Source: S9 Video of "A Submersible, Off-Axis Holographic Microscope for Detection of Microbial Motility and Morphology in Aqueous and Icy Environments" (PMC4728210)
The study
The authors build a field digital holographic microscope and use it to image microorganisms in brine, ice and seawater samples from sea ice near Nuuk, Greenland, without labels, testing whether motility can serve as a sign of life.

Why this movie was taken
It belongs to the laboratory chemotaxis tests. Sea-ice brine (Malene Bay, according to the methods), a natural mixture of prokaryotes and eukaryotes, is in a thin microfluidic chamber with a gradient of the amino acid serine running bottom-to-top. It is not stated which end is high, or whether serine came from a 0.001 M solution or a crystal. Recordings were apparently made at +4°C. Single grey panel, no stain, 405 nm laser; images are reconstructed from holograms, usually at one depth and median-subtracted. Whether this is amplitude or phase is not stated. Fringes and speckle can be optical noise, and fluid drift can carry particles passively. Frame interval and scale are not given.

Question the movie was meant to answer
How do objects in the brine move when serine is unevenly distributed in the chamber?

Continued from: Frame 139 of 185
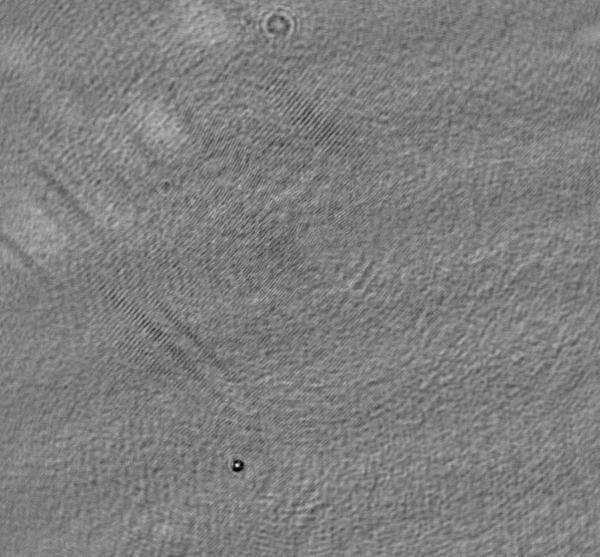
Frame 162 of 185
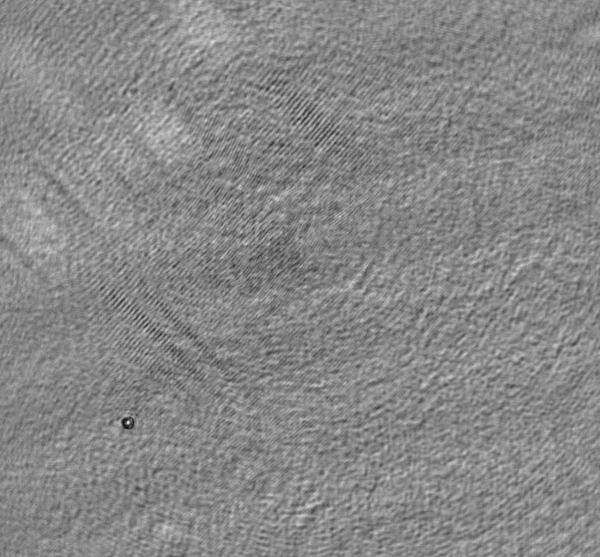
The bending brine current still explains the compact body's course, which turns steadily toward the serine axis. It climbs at about 15 degrees early in the interval and nearly 30 by the end, without a sharp turn. It follows, later and lower down, the same kind of curve as the bodies before it, so neither flagellar or ciliary steering nor a serine response is needed.

The ringed body leaves across the top edge, still rising at just over 70 degrees. The small body left of centre and the pale one trailing it are hard to see against the growing speckle, but they remain, and keep steepening smoothly to about 80 and nearly 70 degrees. They show that the upward bend continues on the left while the compact body is still mainly crossing the chamber.

The compact body's apparent slow stretches fall where images repeat. Its real pace eases by about 15%, while its two companions slow by nearly as much, so a gently weakening current, or their places in it, explains this better than failing thrust.

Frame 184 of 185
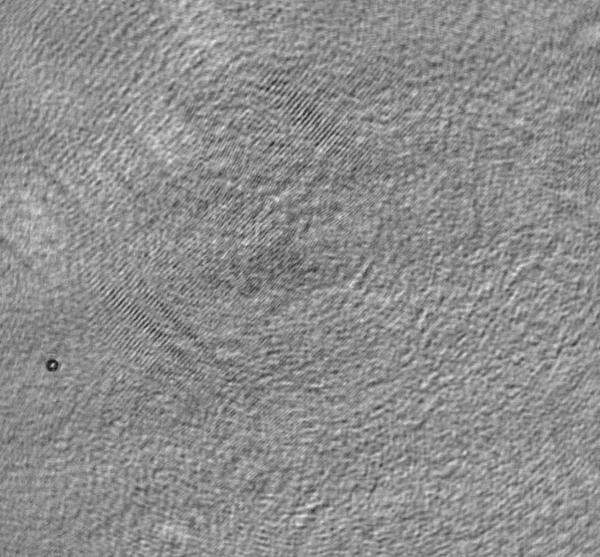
The bending current still best explains the compact body's course, which keeps turning smoothly toward the serine axis. It moves left and upward, climbing at about 30 degrees early in the interval and nearly 45 by the end, so it has gone from dipping to level to climbing without a sharp turn, pause or reversal. A passive cell or grain would do this on a curved streamline, although a cell steering gradually with flagella or cilia cannot be excluded from one track.

Two faint companions near the top left, the small dark body and the pale one trailing it, now rise almost straight along the serine axis, and the dark one reaches the top edge. All three slow slightly at the end, which fits a weakening current better than changing thrust; the compact body's larger dips in pace are repeated images. Its bright centre varies in size and shape as before, but this does not show that it is alive.

As the recording nears its end, another compact body is just entering at the right edge and drifting left like those before it. Shared drift accounts for the motion seen, and neither swimming nor chemotaxis toward or away from serine has been demonstrated.

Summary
Sea-ice brine holds cold-adapted bacteria and protists, some of which can swim with flagella or cilia; known bacterial chemotaxis would lengthen runs up an attractant gradient. Here, however, a bending brine current probably did the moving. No frame interval is given, so times are frame numbers, and some images repeat, which makes every body seem to pause together.

At about frames 14 to 17, bodies across the chamber turned together, as if the fluid itself had changed direction. From frames 1 to 71, one small body, probably a cell, rose along the serine axis and left the top edge, with two fainter bodies rising beside it. From about frame 39, several faint bodies and then a ringed one (about 57) entered from the right and travelled left together. A compact, refractile body followed lower down from about 84. Between frames 96 and 146, the ringed body and its neighbour curved upward and left at the top. The compact body dipped until about 117, levelled near 120, rose from about 129 and climbed at nearly 45 degrees by 184, slowing overall. Two small companions ahead of it turned to almost straight up. No tracked body reversed, tumbled or clearly swam on its own.

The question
The objects moved along smooth, similarly bending paths: leftward across the serine axis on the right of the chamber, then increasingly upward along it on the left. Frames 14 to 17 show this best, because well-separated bodies change course together; 48 to 70 show parallel risers on the left, and 96 to 184 show one body after another following the bend. The movie therefore answers partly: it shows how objects moved, but not that serine caused it. Even the first body's rise (1 to 71), which alone might suggest swimming, shares its turn and its quickening with its neighbours. The high-serine end is unstated, so upward travel cannot be called attraction. A weak bias hidden by flow, or small faint bacteria lost in speckle, remains possible; in other work, Malene Bay brine did show chemotaxis toward serine (PMC11902266).

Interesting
1. Bodies far apart turned nearly together (frames 14 to 17). A pressure change or settling of the chamber is my guess; cells answering one stimulus at once is much less likely, since slow and fast bodies turned alike. Beads or killed cells added to the brine, with pressure recorded, would decide.

2. The compact body moved at about 1.4 to 1.7 times the ringed body's speed (frames 96 to 139), and about a third faster than a faint body close to its path. It could be a cell adding steady thrust, but I favour faster fluid at its depth, with moderate confidence. Its bright, changeable centre fits a dense rounded cell rolling in shear, but also a grain, droplet or focus shift, so my confidence that it is a cell is low. Reconstructing every depth, with quantitative phase, DNA stain or chlorophyll fluorescence, would test both.

3. The current bends toward the serine axis. The gradient itself might drive flow through density differences, and so carry non-swimmers along with nutrient. This is a guess; leakage, pressure or temperature differences are at least as likely. Beads in serine-free, uniform-serine and reversed-gradient chambers would separate these, with live and killed brine compared in each.

